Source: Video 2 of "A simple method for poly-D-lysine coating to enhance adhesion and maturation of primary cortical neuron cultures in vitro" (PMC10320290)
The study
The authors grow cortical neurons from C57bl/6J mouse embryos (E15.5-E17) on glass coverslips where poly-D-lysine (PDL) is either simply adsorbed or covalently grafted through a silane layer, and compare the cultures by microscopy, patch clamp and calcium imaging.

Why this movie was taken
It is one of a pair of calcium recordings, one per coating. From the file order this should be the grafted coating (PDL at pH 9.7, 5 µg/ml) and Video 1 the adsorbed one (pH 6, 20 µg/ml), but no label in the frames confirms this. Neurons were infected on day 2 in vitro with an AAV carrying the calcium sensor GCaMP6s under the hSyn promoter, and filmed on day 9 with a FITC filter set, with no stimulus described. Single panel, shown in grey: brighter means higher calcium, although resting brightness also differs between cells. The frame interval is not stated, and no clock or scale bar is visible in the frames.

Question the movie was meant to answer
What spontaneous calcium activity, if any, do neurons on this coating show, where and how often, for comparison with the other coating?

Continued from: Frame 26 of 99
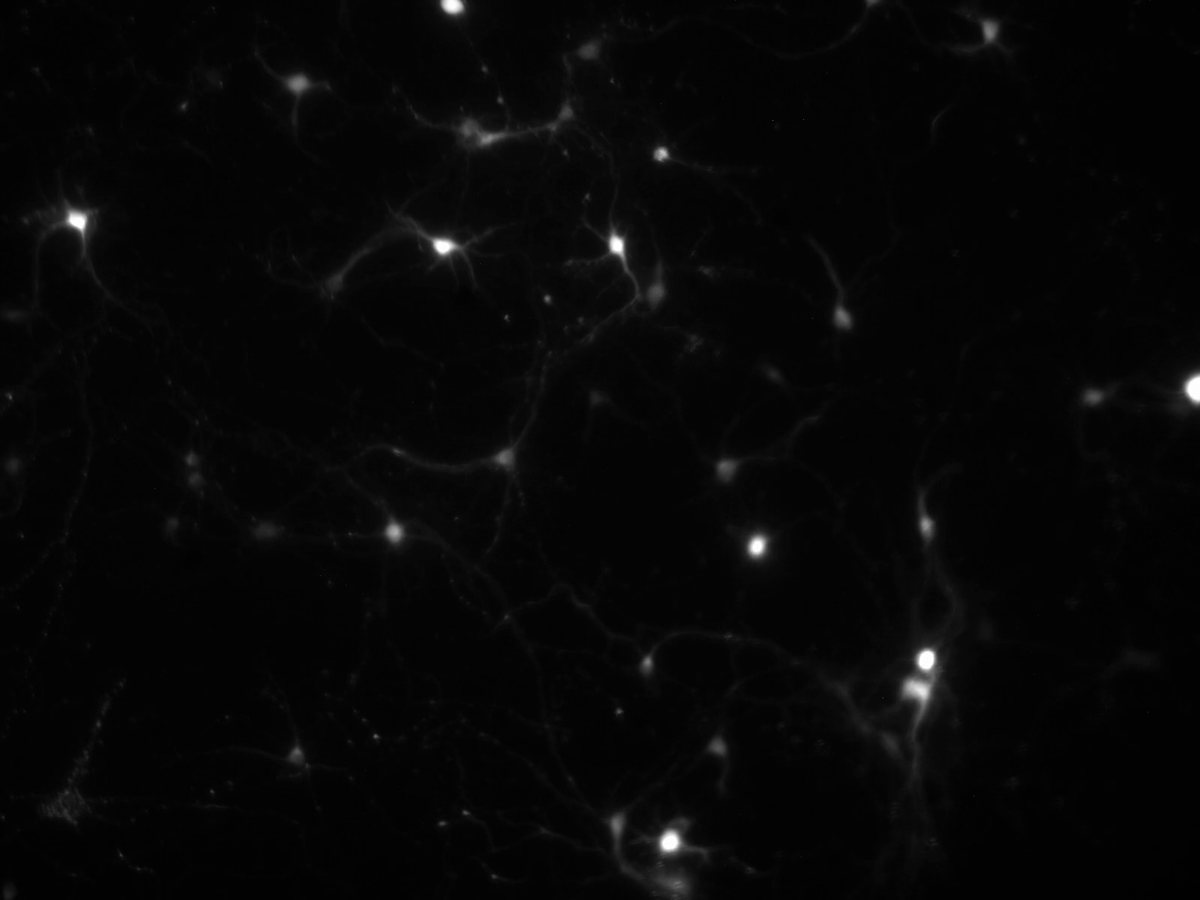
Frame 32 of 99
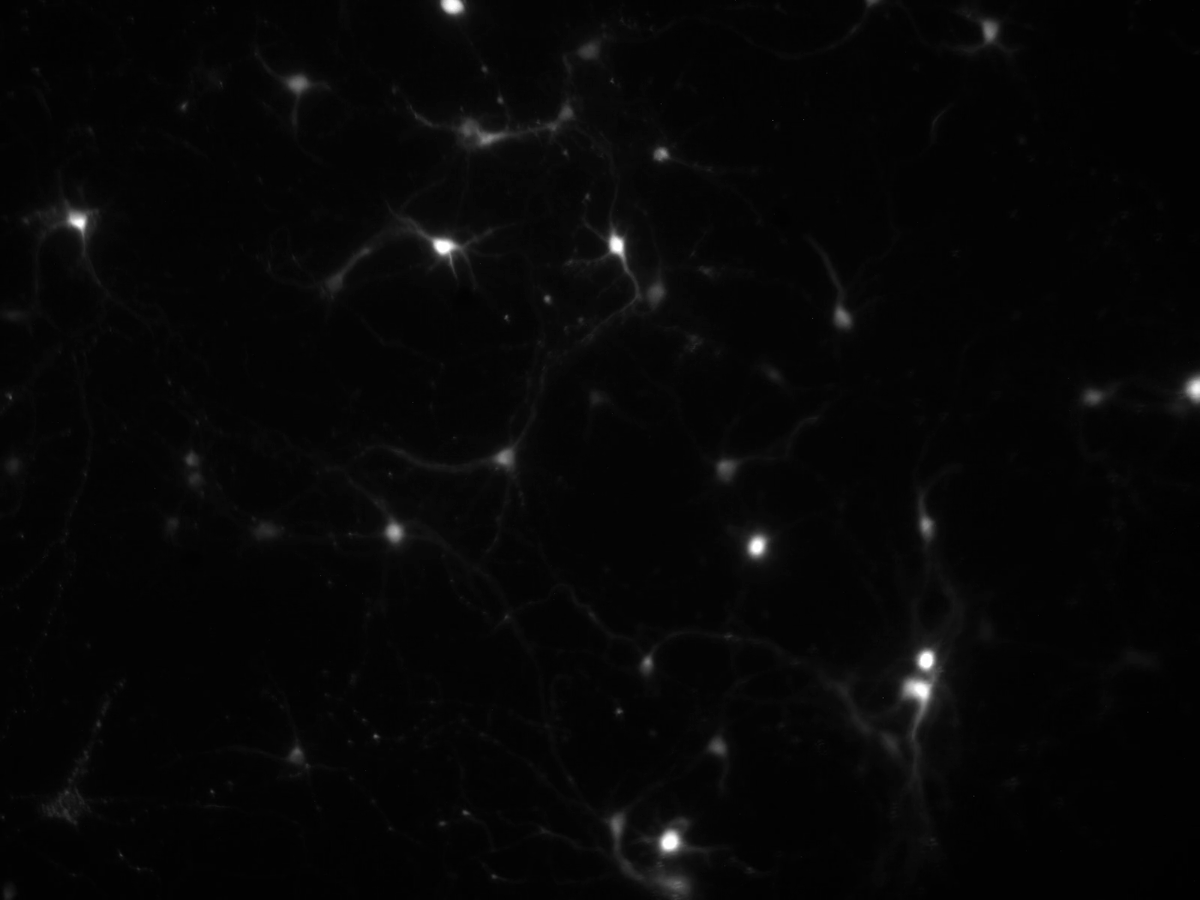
Recovery dominates at first, then three cells begin to brighten from about frame 30. The clearest fall is in the right-edge neuron, whose glare shrinks steadily and whose proximal neurites dim with it. Its calcium is therefore coming down after a long, bright episode, which makes fixed overload unlikely and fits prolonged firing that has stopped or slowed. The far-left neuron's soma dims along with its dendrites, the small upper-centre neuron drops further, and the bottom neuron's neurites fade.

From frame 30 the lower partner of the pair brightens clearly, with a slight gain in the process below it, while the upper soma loses signal. That opposite course shows the two touching cells can fire independently. The triangular neuron's soma brightens modestly from frame 31, probably with a few spikes. In the bright multipolar neuron, one short descending branch lights up more than the others; this may be local calcium entry in that dendrite, though the saturated soma could hide spikes.

The bright spot on the triangular neuron's leftward process fades gradually over these frames without having grown into a somatic response. The round, nearly neurite-free cell is unchanged.

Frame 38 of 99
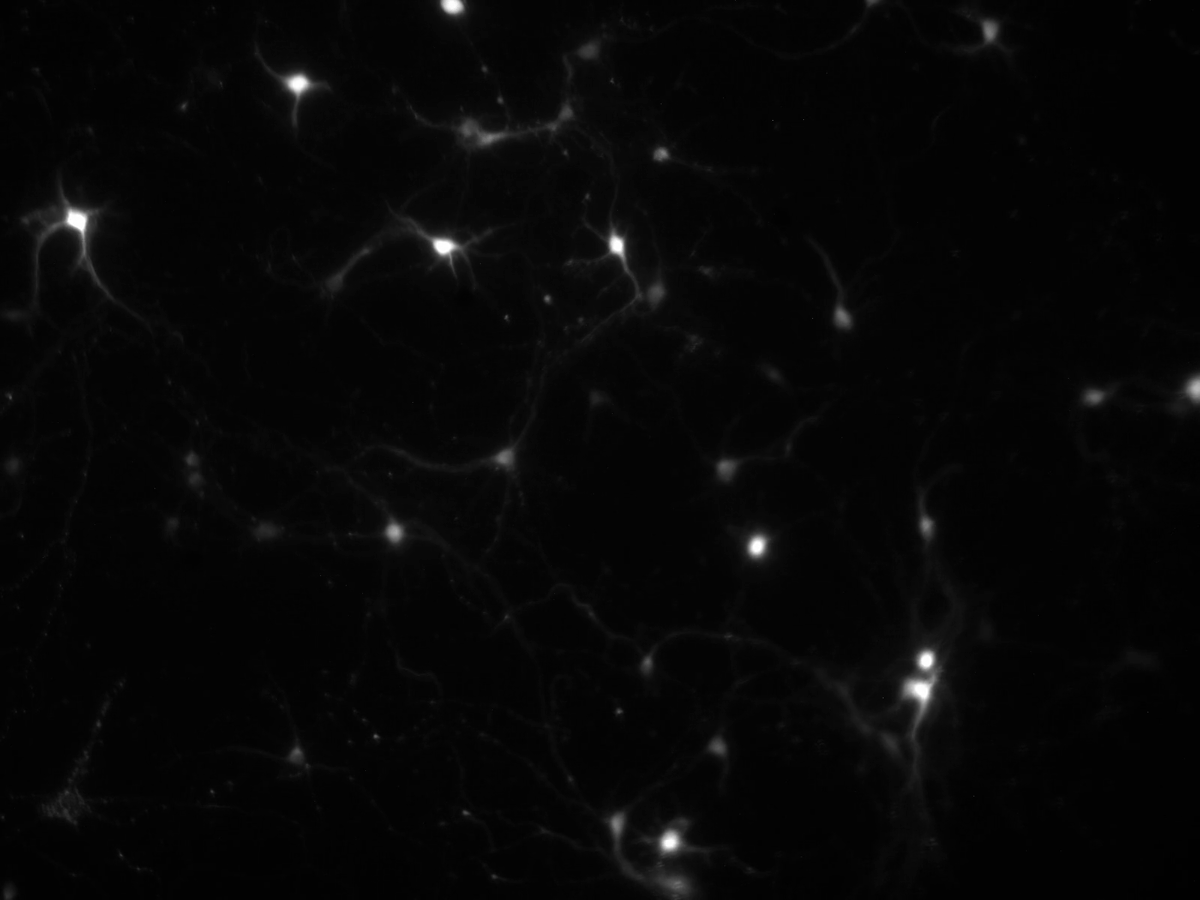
Two neurons fire strongly one after the other. The small upper-left neuron brightens at frame 34 and reaches near saturation by about frame 35, with its short neurites lighting up alongside the soma. It stays bright through frame 38, through continued spiking or simply slow calcium and sensor decay. The far-left neuron keeps declining until frame 36, gains signal at frame 37, and its soma and curving dendrites brighten sharply together at frame 38. It had been silent for about 14 frames after a run of bursts only two to four frames apart, so this cell fires in clusters separated by pauses rather than at one fixed period.

The triangular neuron's modest rise peaks at frame 34 and then fades, and the lower partner of the pair reaches its brightest at about frame 35 before easing. One short branch of the bright multipolar neuron also stays lit.

The upper-left and far-left neurons are fairly close, but a lag of three to four frames, no traceable connection and a single pairing make coupling a guess. Activity remains local. The faint upper-right neurite segment fades from frame 36 without any somatic response, consistent with a local or axonal signal or with drift.

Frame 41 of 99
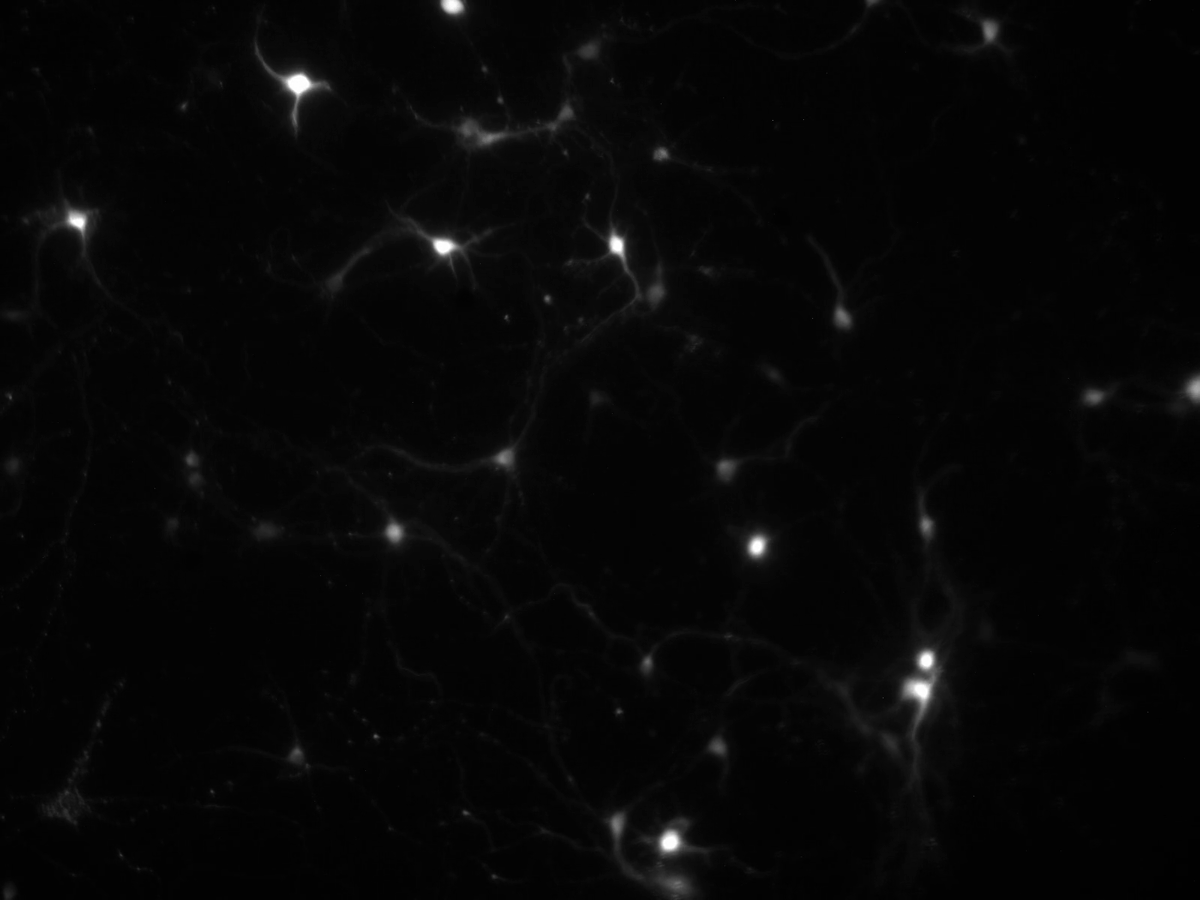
The two neurons now trade places: the small upper-left cell fires again as the far-left neuron recovers. The upper-left cell is little changed at frame 39, then its soma and three neurites brighten together at frame 40 and stay bright at frame 41, the curved upper neurite most clearly. A second rise on top of calcium still elevated from frame 35 fits renewed spiking invading the neurites, since slow sensor decay alone could not add signal.

The far-left neuron's latest transient is already ending. Its dendrites fade from frame 39 and the soma loses its glare by frame 41, a quicker somatic decline than after its earlier run of bursts, which suggests a single shorter burst with less calcium to clear.

This time the far-left cell leads by two to three frames, reversing the earlier order. That weakens a simple one-way drive; mutual coupling, shared unlabelled input or chance all remain possible. The bottom neuron's soma and neurites also brighten modestly, while most other labelled neurons are steady, so activity is still local.

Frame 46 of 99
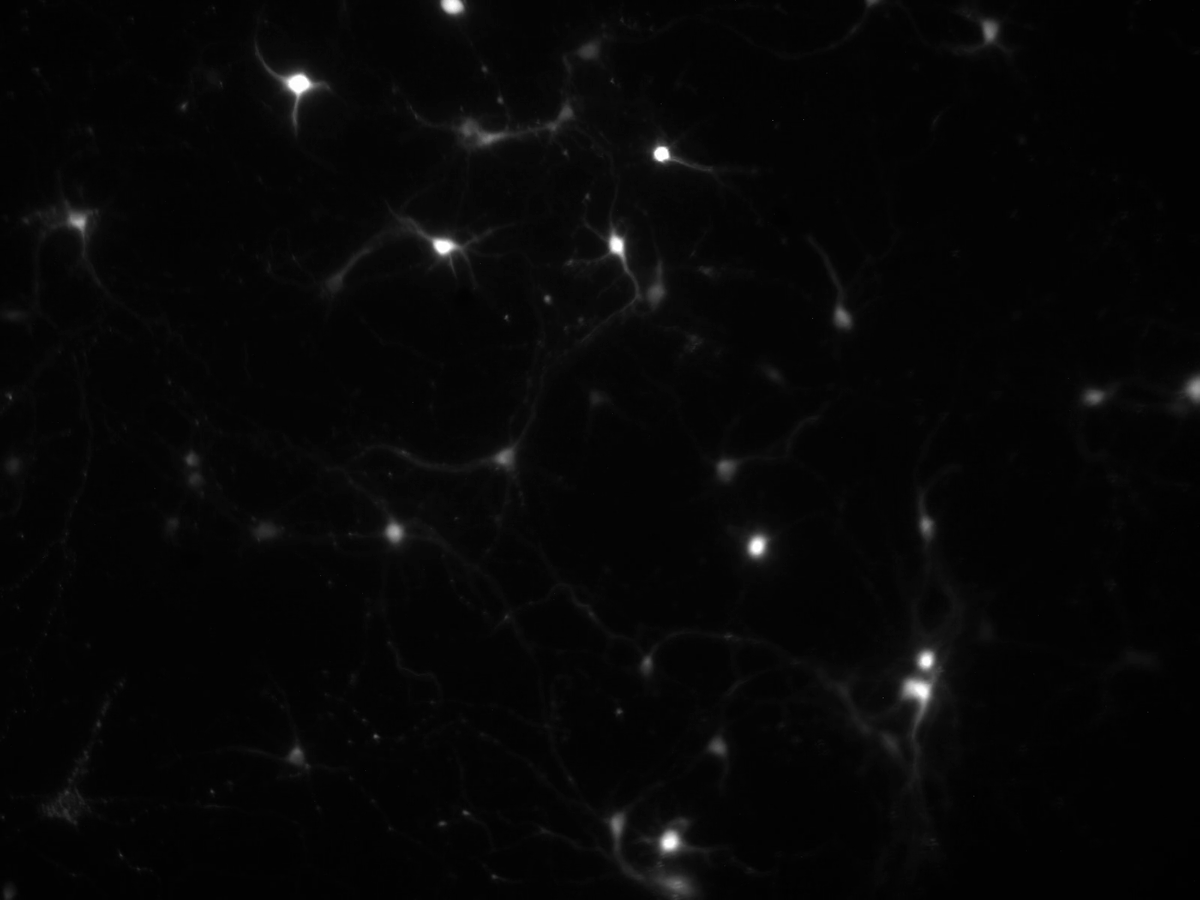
The small upper-centre neuron fires again, about 32 frames after its first transient. It stays dim until about frame 43, brightens clearly from frame 44, then climbs to near saturation by frame 46 as its single clear neurite lights up with the soma. This repeats its earlier staged, whole-cell rise, so the cell probably fires another spike train that loads calcium faster than it is cleared. Having returned close to baseline between events, it can evidently still restore its resting calcium.

The triangular neuron, which brightened modestly alongside it at frame 13, does not respond this time, and neither does the far-left neuron. That makes reliable links among the three less likely, and chance overlap more so.

The far-left neuron's soma keeps dimming as its latest transient ends. The upper-left neuron's soma stays near saturation, but its neurites begin to fade from about frame 43, which suggests its spiking has slowed while calcium and sensor decay lag in the soma. With no other labelled cell showing a comparable rise, activity is still recurrent but uncoordinated.

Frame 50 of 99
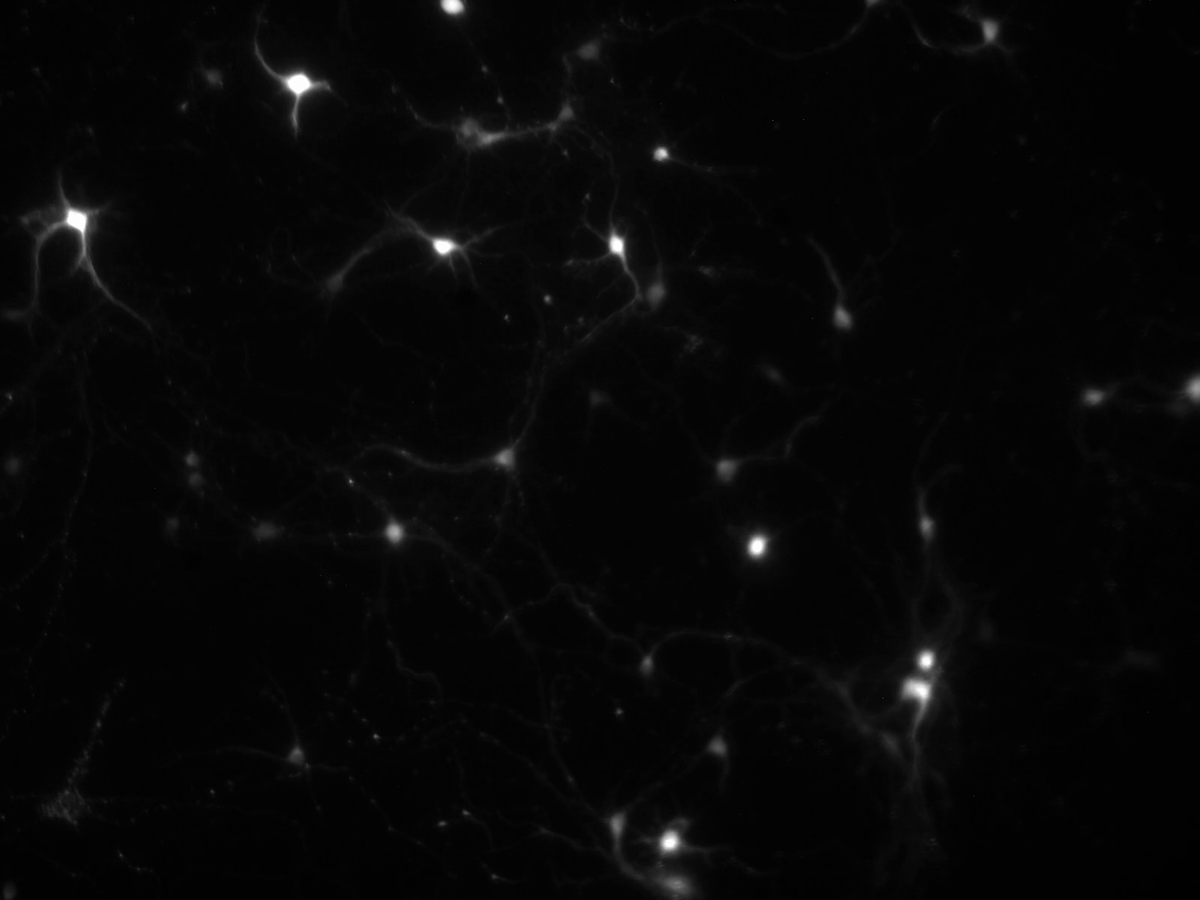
The far-left neuron fires again after another pause, abruptly and throughout the cell. Its soma and dendrites start to gain signal at frame 49, then brighten sharply together at frame 50, as expected if a spike burst invades the dendrites. This comes about 12 frames after its last event, so pauses between its bursts vary.

The upper-left neuron fires with it: its neurites had faded by nearly half, then regain their signal at frame 49, the same frame in which the far-left rise begins. This is their third close pairing, which makes weak coupling or shared input worth considering. Yet their order and lag vary and both cells fire often, so chance is not excluded.

The small upper-centre neuron's soma and neurite fade together from frame 47, so this transient too was short. A tiny spot appears at frame 48 on a process above the round soma left of the triangular neuron and persists; it could be local calcium entry or drifting material. The upper-right neuron's curved process brightens about fourfold from a very dim level at frames 48–49 with little somatic change. Most other cells stay steady, so there is no network burst.

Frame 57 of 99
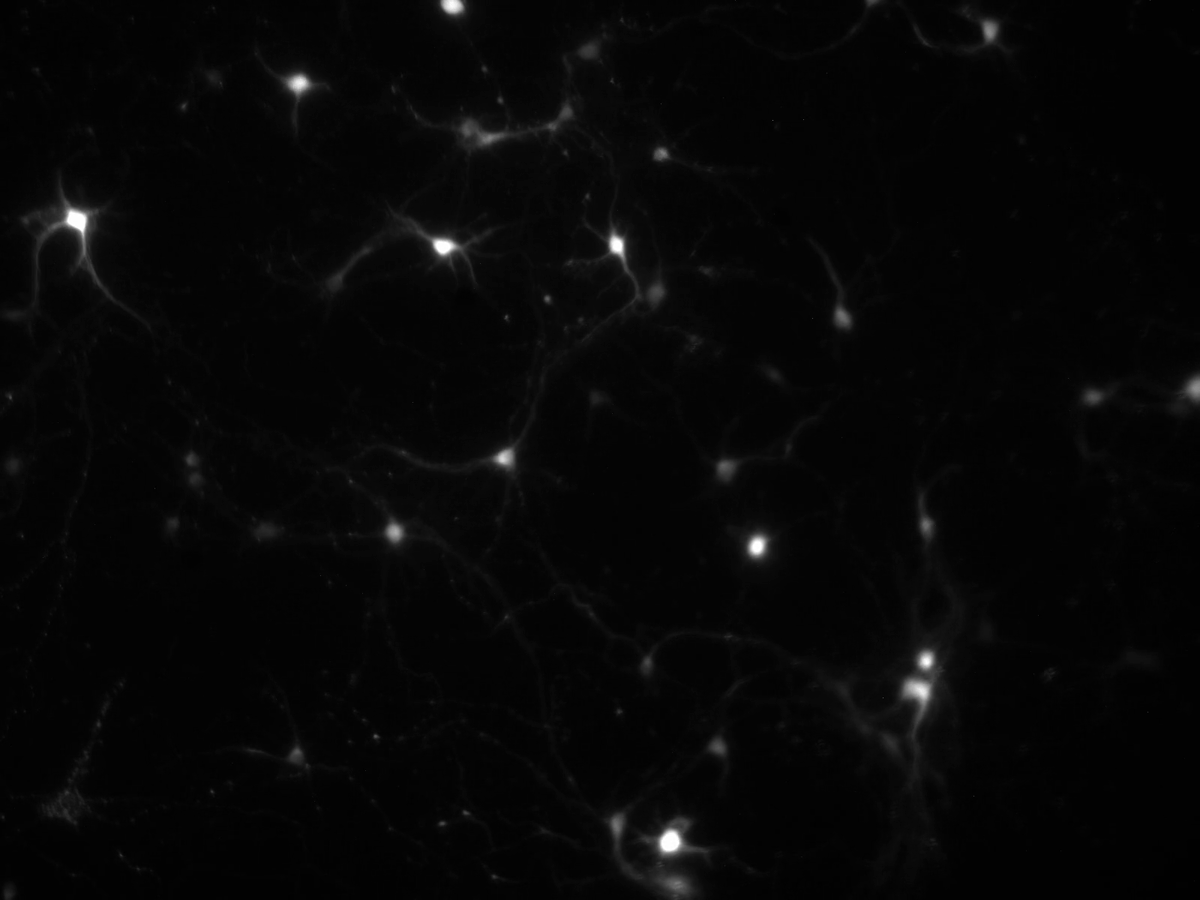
Three neurons fire in partial overlap while the small upper-left neuron recovers. The triangular neuron is first: its soma and nearby processes brighten in two steps, at about frame 52 and again at frame 56, reaching its highest level so far, so it probably fires two short spike bursts. The far-left neuron's dendrites fade to frame 54, then brighten again at frames 55–56, a new burst on top of remaining calcium. The bottom neuron gains slightly around frame 52, then its soma and short neurites brighten strongly from frame 56 to frame 57, as expected for a spike burst.

The rises at frames 55–57 fall close together in cells that lie far apart. Shared or relayed input is possible, but no wave is seen passing between them.

The upper-left neuron's neurites fade strongly and its somatic glare shrinks, confirming that its long bright phase was reversible calcium loading. It keeps declining while the far-left cell fires, so any coupling between them is not reliable. The small upper-centre neuron returns toward baseline, and the tiny spot left of the triangular neuron fades without a somatic response. Most labelled cells remain out of step.

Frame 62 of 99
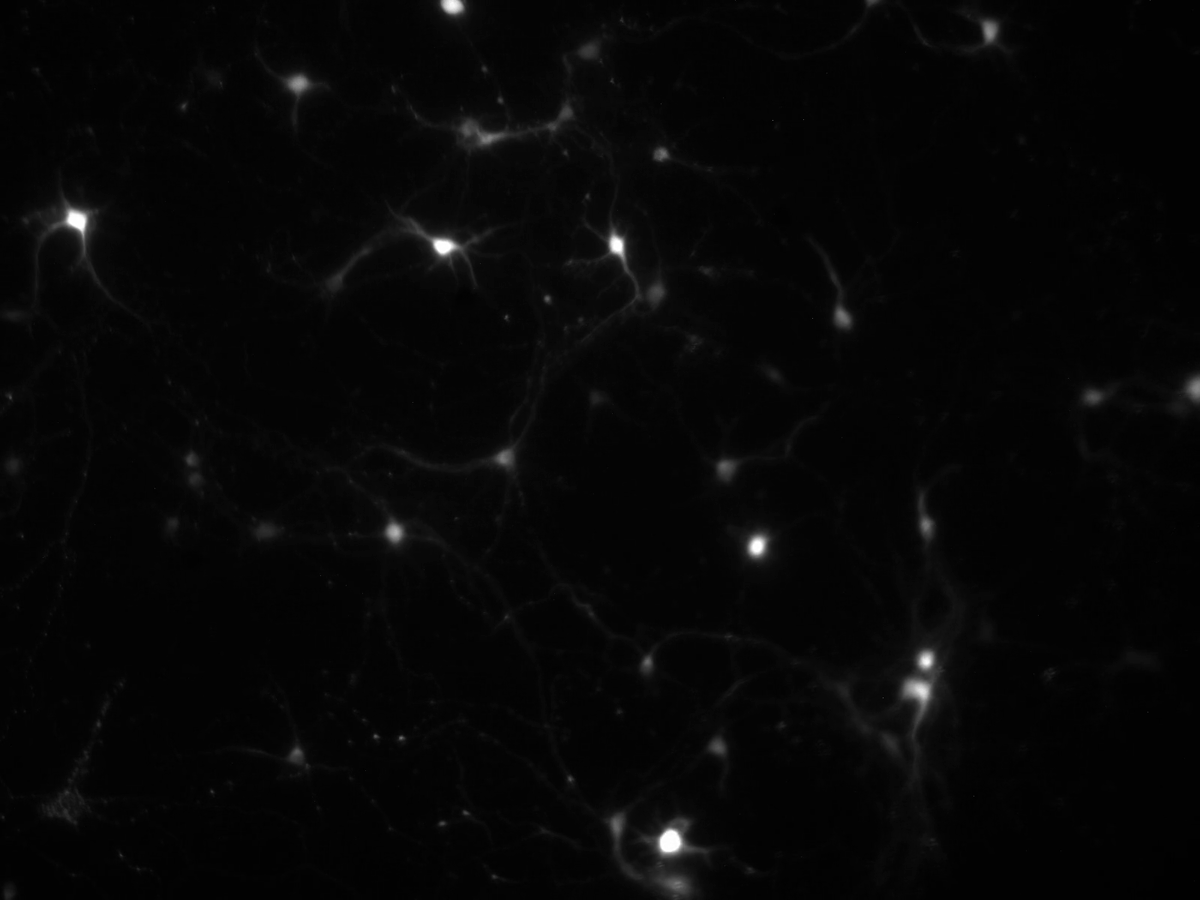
The network enters another recovering phase after a last pulse in the bottom neuron. That cell's short neurites and glare brighten once more at frame 59 and then begin to fade by frames 61–62, although its soma stays near saturation. Renewed signal in the neurites cannot come from slow decay, so the cell fired again before starting to recover. Its nearby labelled neighbours hold steady, so this activity does not visibly recruit them.

The far-left neuron's dendrites stay lit to about frame 60 and then fade while its soma remains near saturation, so its latest run of bursts is ending. The small upper-left neuron's soma and short neurites dim further, bringing it closer to its resting level, and the triangular neuron loses its somatic gain, as expected after brief firing. The small lower-centre soma gains a little by frame 62, too little to call a burst.

One of a pair of tiny spots on fine processes at the lower left brightens by frame 62. It could be calcium entry at an axonal varicosity, but without an associated somatic response it does not establish firing.

